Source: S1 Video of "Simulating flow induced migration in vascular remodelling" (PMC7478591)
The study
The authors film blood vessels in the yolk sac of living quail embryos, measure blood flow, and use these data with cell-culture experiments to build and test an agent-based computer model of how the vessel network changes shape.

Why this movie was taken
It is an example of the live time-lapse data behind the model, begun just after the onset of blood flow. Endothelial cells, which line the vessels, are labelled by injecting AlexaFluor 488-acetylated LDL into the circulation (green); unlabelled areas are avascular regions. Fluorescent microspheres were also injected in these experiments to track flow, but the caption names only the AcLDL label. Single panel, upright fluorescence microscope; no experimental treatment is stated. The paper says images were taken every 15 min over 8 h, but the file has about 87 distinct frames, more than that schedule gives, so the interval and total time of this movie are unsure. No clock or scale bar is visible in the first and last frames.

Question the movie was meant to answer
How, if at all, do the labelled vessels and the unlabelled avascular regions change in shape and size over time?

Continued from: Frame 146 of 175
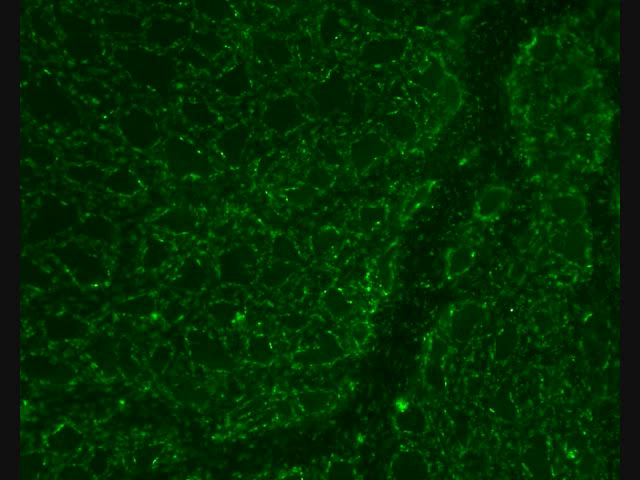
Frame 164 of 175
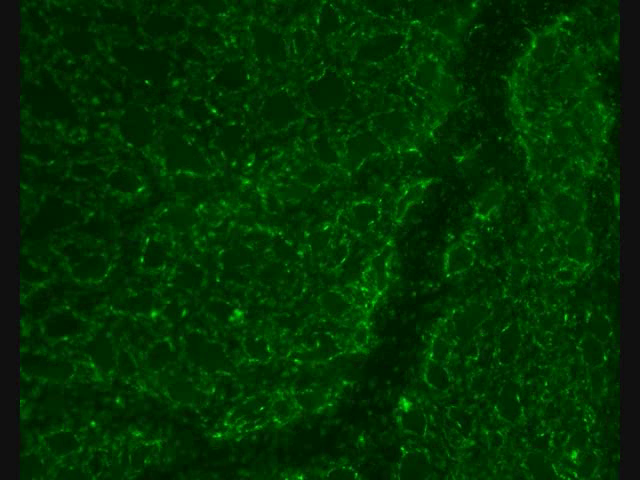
The endothelium keeps building up along the broad corridor, which now looks more like a developing larger vessel than an isolated gap. AcLDL-marked tissue forms a denser, straighter bank on the crowded side and a more continuous one opposite. At its lower end the dark interior can be followed as it bends beneath the slender rows of puncta, so the channel seems to continue through the plexus. With no visible flow, an avascular strip or fold is still possible.

The two isolated islands diverge. The lower keeps its oval centre and rim, while the upper gradually loses its ring and ends as a hazy patch with a few bright puncta. Endothelium may be absorbing that pillar into the channel, as vessels do elsewhere when they fuse, but defocus could also hide it.

The parallel rows merge into a tapered mesh, so my suggestion of shear-aligned cells is weaker. A middle island's rim fades only at the end, too late to call closure. The bodies on opposite sides of the corridor separate very slightly further, consistent with continued stretch.

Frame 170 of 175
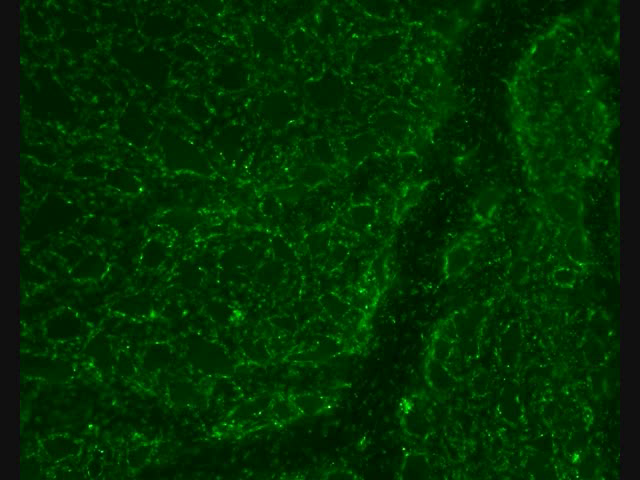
The endothelium keeps its broad corridor open through this interval, slightly wider than before, and the case for a vessel strengthens. Many fine AcLDL puncta are sharp inside the corridor, while the interiors of most nearby avascular islands stay smooth and largely free of them. Much of this speckle repeats the pattern of the previous view, as signal fixed in the tissue would, so it probably belongs to endothelium of the channel's roof or floor rather than to cells or particles drifting in the lumen. The puncta sharpen with the whole picture, so they need not be new arrivals.

The lower isolated island loses most of its ring, keeping a bright edge toward the main channel and a faint centre. I described its rim as stable last time; that no longer holds, but one softened view cannot establish that endothelium is absorbing the pillar. The upper one remains a hazy patch. On the diffuse side, a small oval island shows a nearly complete rim, already partly visible before. The bank near it blurs while puncta elsewhere sharpen, suggesting uneven focus rather than endothelial retreat. The large labelled bodies barely move.

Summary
The quail yolk sac starts with a plexus of endothelial tubes around avascular islands. Elsewhere, flow-guided endothelial migration and fusion of capillaries enlarge vessels, including the quail vitelline vessels (PMC7947306); this movie does not show flow. At frame 1, AcLDL puncta outline a honeycomb with no trunk. A small gap opens low in the tissue by about frames 26-32, a second dark strip appears high up by about 62, and the two join through the middle by 92. The resulting oblique corridor then widens to the end, gains continuous AcLDL-marked banks and bends into a lower extension. It is probably an emerging larger vessel cutting through former mesh, though an avascular strip or fold is not excluded. The large diffuse-side island is crossed by endothelium by 122, and two islands in or beside the corridor lose their rims late, between 146 and 170. The file holds 30 distinct views, one about every six frames; at the stated 15-min spacing they span about 7 h, but no clock confirms this.

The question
The movie answers partly. Vessels change unequally: one oblique corridor opens and widens about threefold to fourfold along its lower and middle parts after frame 31, while much of the surrounding mesh persists. Its width rises mostly gradually, with one clear step near 92 where the middle opens. Islands show no uniform growth or shrinkage. Most keep rounded or oval forms; the large diffuse-side one is divided in two and both halves are faint by 164-170, and many on the crowded side look less distinct at the end. Focus and compression could explain some of this, so true closure is unproven. Without a scale or visible flow, absolute sizes, speeds and causes remain unresolved.

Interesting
First, labelled bodies flanking the corridor move apart by about a quarter between frames 1 and 170, while two on the crowded side change spacing by only a few per cent. The extra distance nearly equals the corridor's gain in width, so the banks part rather than the whole sheet stretching evenly. Mouse yolk-sac fusion gives jumps in diameter (PMC7947306); this mostly smooth widening suggests outward growth or dilation after an initial merger. Confidence is moderate; track endothelial nuclei in uncompressed data and measure flow.

Second, fine puncta lie inside the corridor and much of their pattern persists from one view to the next, while most islands look clear. They probably mark endothelium above or below a lumen. Confidence is moderate, because compression can carry detail over; test with confocal sections, an endothelial reporter and a luminal dye or the microspheres.

Third, the large diffuse-side island is divided by an endothelial band while a smaller ringed island below it remains. Bridging a pillar as a larger vessel opens nearby would mean that splitting and merging proceed together. Confidence is moderate to low because a vessel at another depth could cross it; test with z-stacks and flow maps, then alter flow.

